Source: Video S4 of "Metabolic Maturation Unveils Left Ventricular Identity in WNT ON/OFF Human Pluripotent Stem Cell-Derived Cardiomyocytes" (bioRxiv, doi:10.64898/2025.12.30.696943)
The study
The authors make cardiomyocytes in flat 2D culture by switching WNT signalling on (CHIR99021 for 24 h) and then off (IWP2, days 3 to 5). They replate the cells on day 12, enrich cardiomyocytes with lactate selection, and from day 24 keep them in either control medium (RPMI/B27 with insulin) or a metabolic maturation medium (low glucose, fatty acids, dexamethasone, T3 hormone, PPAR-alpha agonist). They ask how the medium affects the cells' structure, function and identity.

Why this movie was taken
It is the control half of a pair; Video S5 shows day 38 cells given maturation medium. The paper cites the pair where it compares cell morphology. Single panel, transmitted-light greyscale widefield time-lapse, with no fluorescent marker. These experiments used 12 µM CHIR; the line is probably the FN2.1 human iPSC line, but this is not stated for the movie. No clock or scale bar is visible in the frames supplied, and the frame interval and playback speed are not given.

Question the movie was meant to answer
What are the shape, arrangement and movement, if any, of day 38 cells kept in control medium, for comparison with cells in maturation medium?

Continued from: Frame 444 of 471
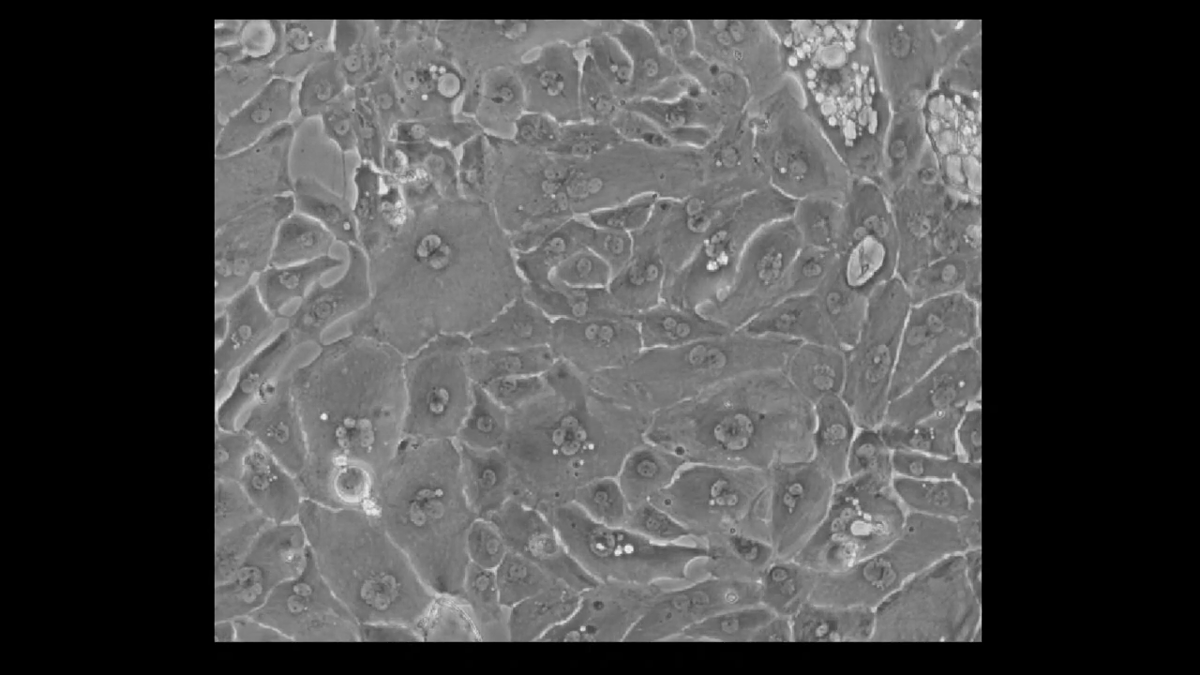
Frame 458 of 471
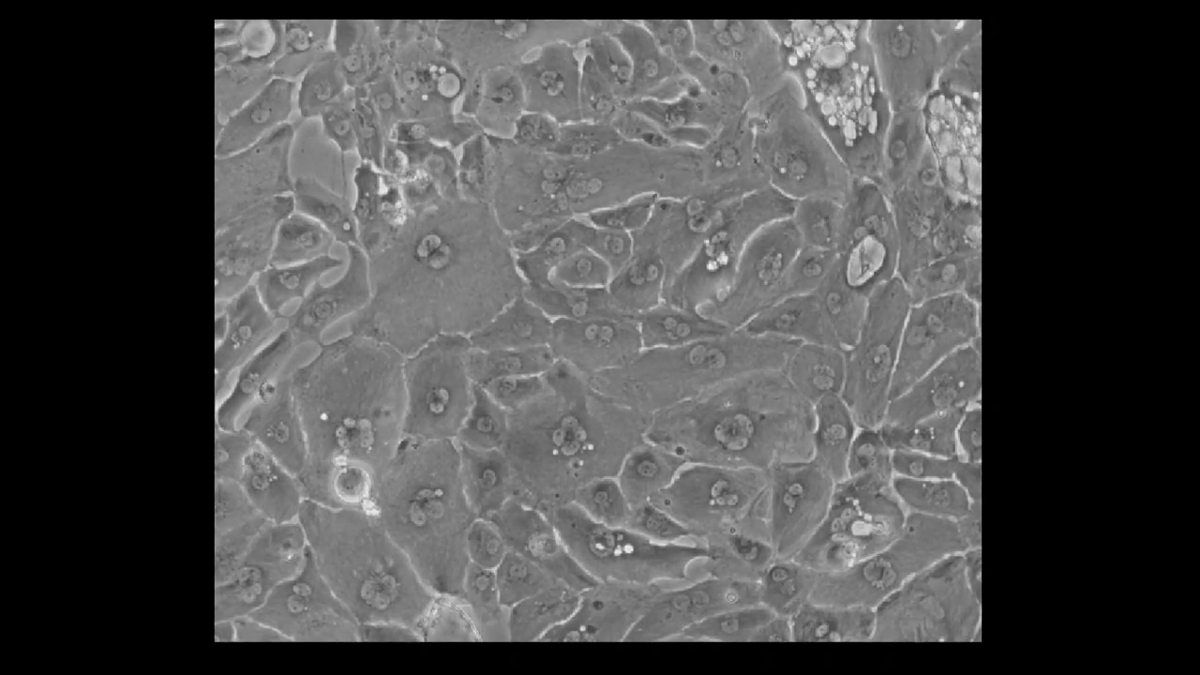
The sheet stays in diastole through frame 456 and may be just starting its next contraction at 458. In that last frame, faint dark shading appears beside the nuclei of the cell carrying the bright oval body, which was flat two frames earlier. Most other cells, including the central multinucleate cell and the large cell above the ringed round body, remain smooth. The shading is slight, so only deepening folds in the next frames would confirm a beat.

The place and time both fit: this cell has been among the first to fold in several beats, and the predicted window was 455 to 459. If this is the onset, the cycle is again about 50 to 53 frames, and calcium is probably just reaching the myofilaments there. Its early folding could mean earlier excitation, faster force development or a surface that buckles easily; it does not make this cell the pacemaker. No twitch interrupted the rest, and borders and nuclear clusters held position.

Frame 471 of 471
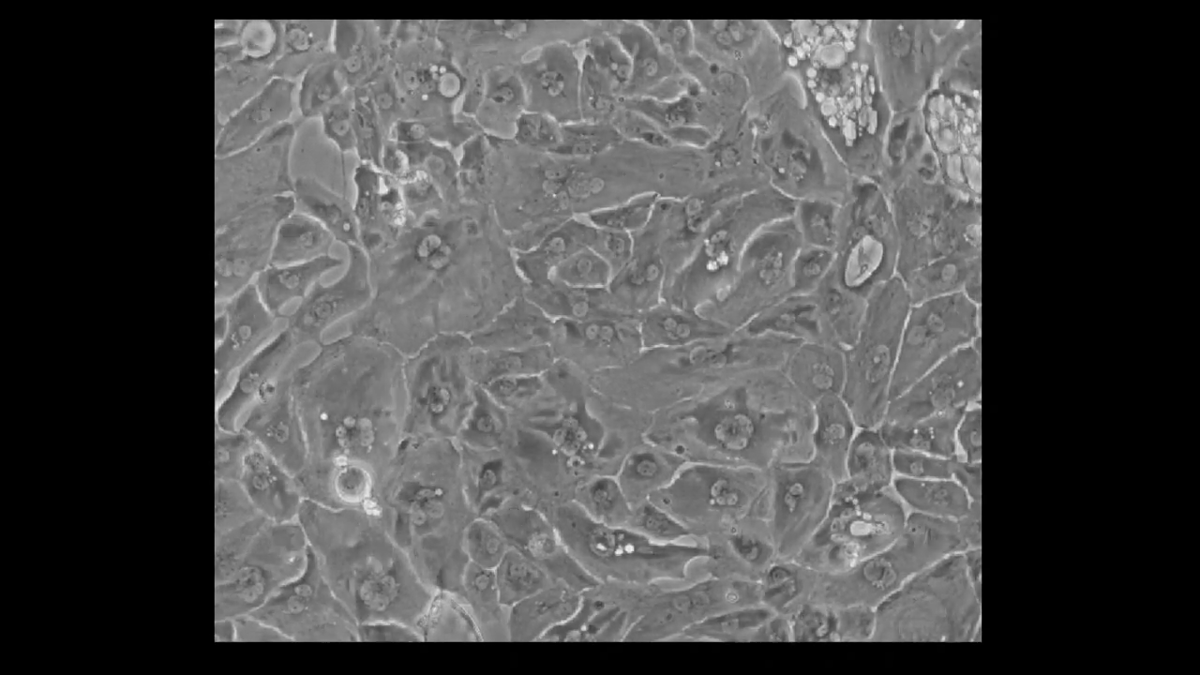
The sheet confirms the beat suspected at 458 and is partly relaxed when the movie ends. Folds spread by 460 to 462, deepen by 465 and hold to 469. By 471 the large cell above the ringed round body has almost smoothed, while its binucleate neighbour and the central multinucleate cell stay creased, repeating the usual order. Eight cycles since frame 50 average about 51 frames, so a stable pacemaker drives this field from inside or outside it.

The very broad cell with paired nuclei keeps its streaks at 471, after the large cell has smoothed. Pull from that neighbour alone therefore explains them poorly; weak contraction of its own, or pull from other cells still contracting, is likelier.

Control-medium cells thus form a flat, polygonal, often multinucleate sheet without a shared axis, beating together with cell-specific timing. The movie alone cannot show how maturation medium changes this.

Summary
These day 38 stem-cell-derived cardiomyocytes form a nearly confluent sheet that contracts together without visible external stimulation. The movie holds ten contractions, including one already under way at frame 1 and one unfinished at 471. Onsets fall near frames 50, 102, 152, 205, 254, 305, 355, 408 and 459, so cycles last 49 to 53 frames, average 51 and show no trend. Each contraction takes about a third of the cycle.

During each beat, cells buckle around their nuclei, hold for several frames, then flatten. Most borders move by only about one percent of a cell's width, so myosin probably pulls against firm attachments. Between beats (frames 98, 291, 400) no cell visibly twitches alone. Folding spreads with no direction across the field. A regular pacemaker, inside or outside the field, probably excites the cells through gap junctions, with calcium driving contraction and its removal allowing relaxation; voltage, calcium and coupling were not measured. Borders and nuclear clusters recover nearly the same resting positions after every beat, with a slight slow tail of about 15 frames, so recoil is essentially elastic and arrangement does not change.

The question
Control-medium cells are broad, flat polygons of very uneven size, packed edge to edge without a shared long axis; many hold two or more nuclear profiles. Frames 98, 291 and 400 show this resting arrangement. The cells contract rhythmically together; the movement is mostly local buckling, with little displacement of borders.

The movie answers the descriptive question clearly for this field. For the comparison, the companion Video S5 (maturation medium) shows longer, fibrous-looking cells running in parallel over much of its field, with cell-free gaps, and beating about every 28 frames. That fits a change in shape and alignment, and perhaps rate. Each condition is one field, cell density differs, and without a scale or frame interval neither cell size nor beats per minute can be compared. Sarcomeres are not resolved.

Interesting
1. Timing is cell-specific and repeats. The large cell above the ringed round body holds its folds for only 9 to 10 frames and smooths before its binucleate neighbour (11 to 12) and the central multinucleate cell. The cell beside the bright oval body folds first and relaxes among the last, about 15 frames. The central cell folds late although its nuclei move on time. I am fairly sure of the order, unsure of the cause: calcium handling, action-potential duration, load or ease of buckling. In a model, strong coupling evened out action potentials but not contraction [PMC12259345]. Combined voltage and calcium imaging with traction force microscopy would separate these.

2. Several large cells contain rosettes of nuclear profiles (frames 98 and 400). Failed cytokinesis, fusion or lobed nuclei could explain them. The clusters are clear; nuclear number is not. DNA, lamin and membrane staining would count nuclei, and mixing differently labelled cells would test fusion.

3. The very broad cell with paired nuclei folds about half as strongly as its neighbours, with streaks radiating from its nuclei, and keeps them two to three frames after the large cell relaxes in most beats (frames 368 and 471). Weak contraction of its own is somewhat likelier than passive pulling; confidence is low to moderate. Troponin staining after calcium imaging, or laser-cutting its contacts, would test this.

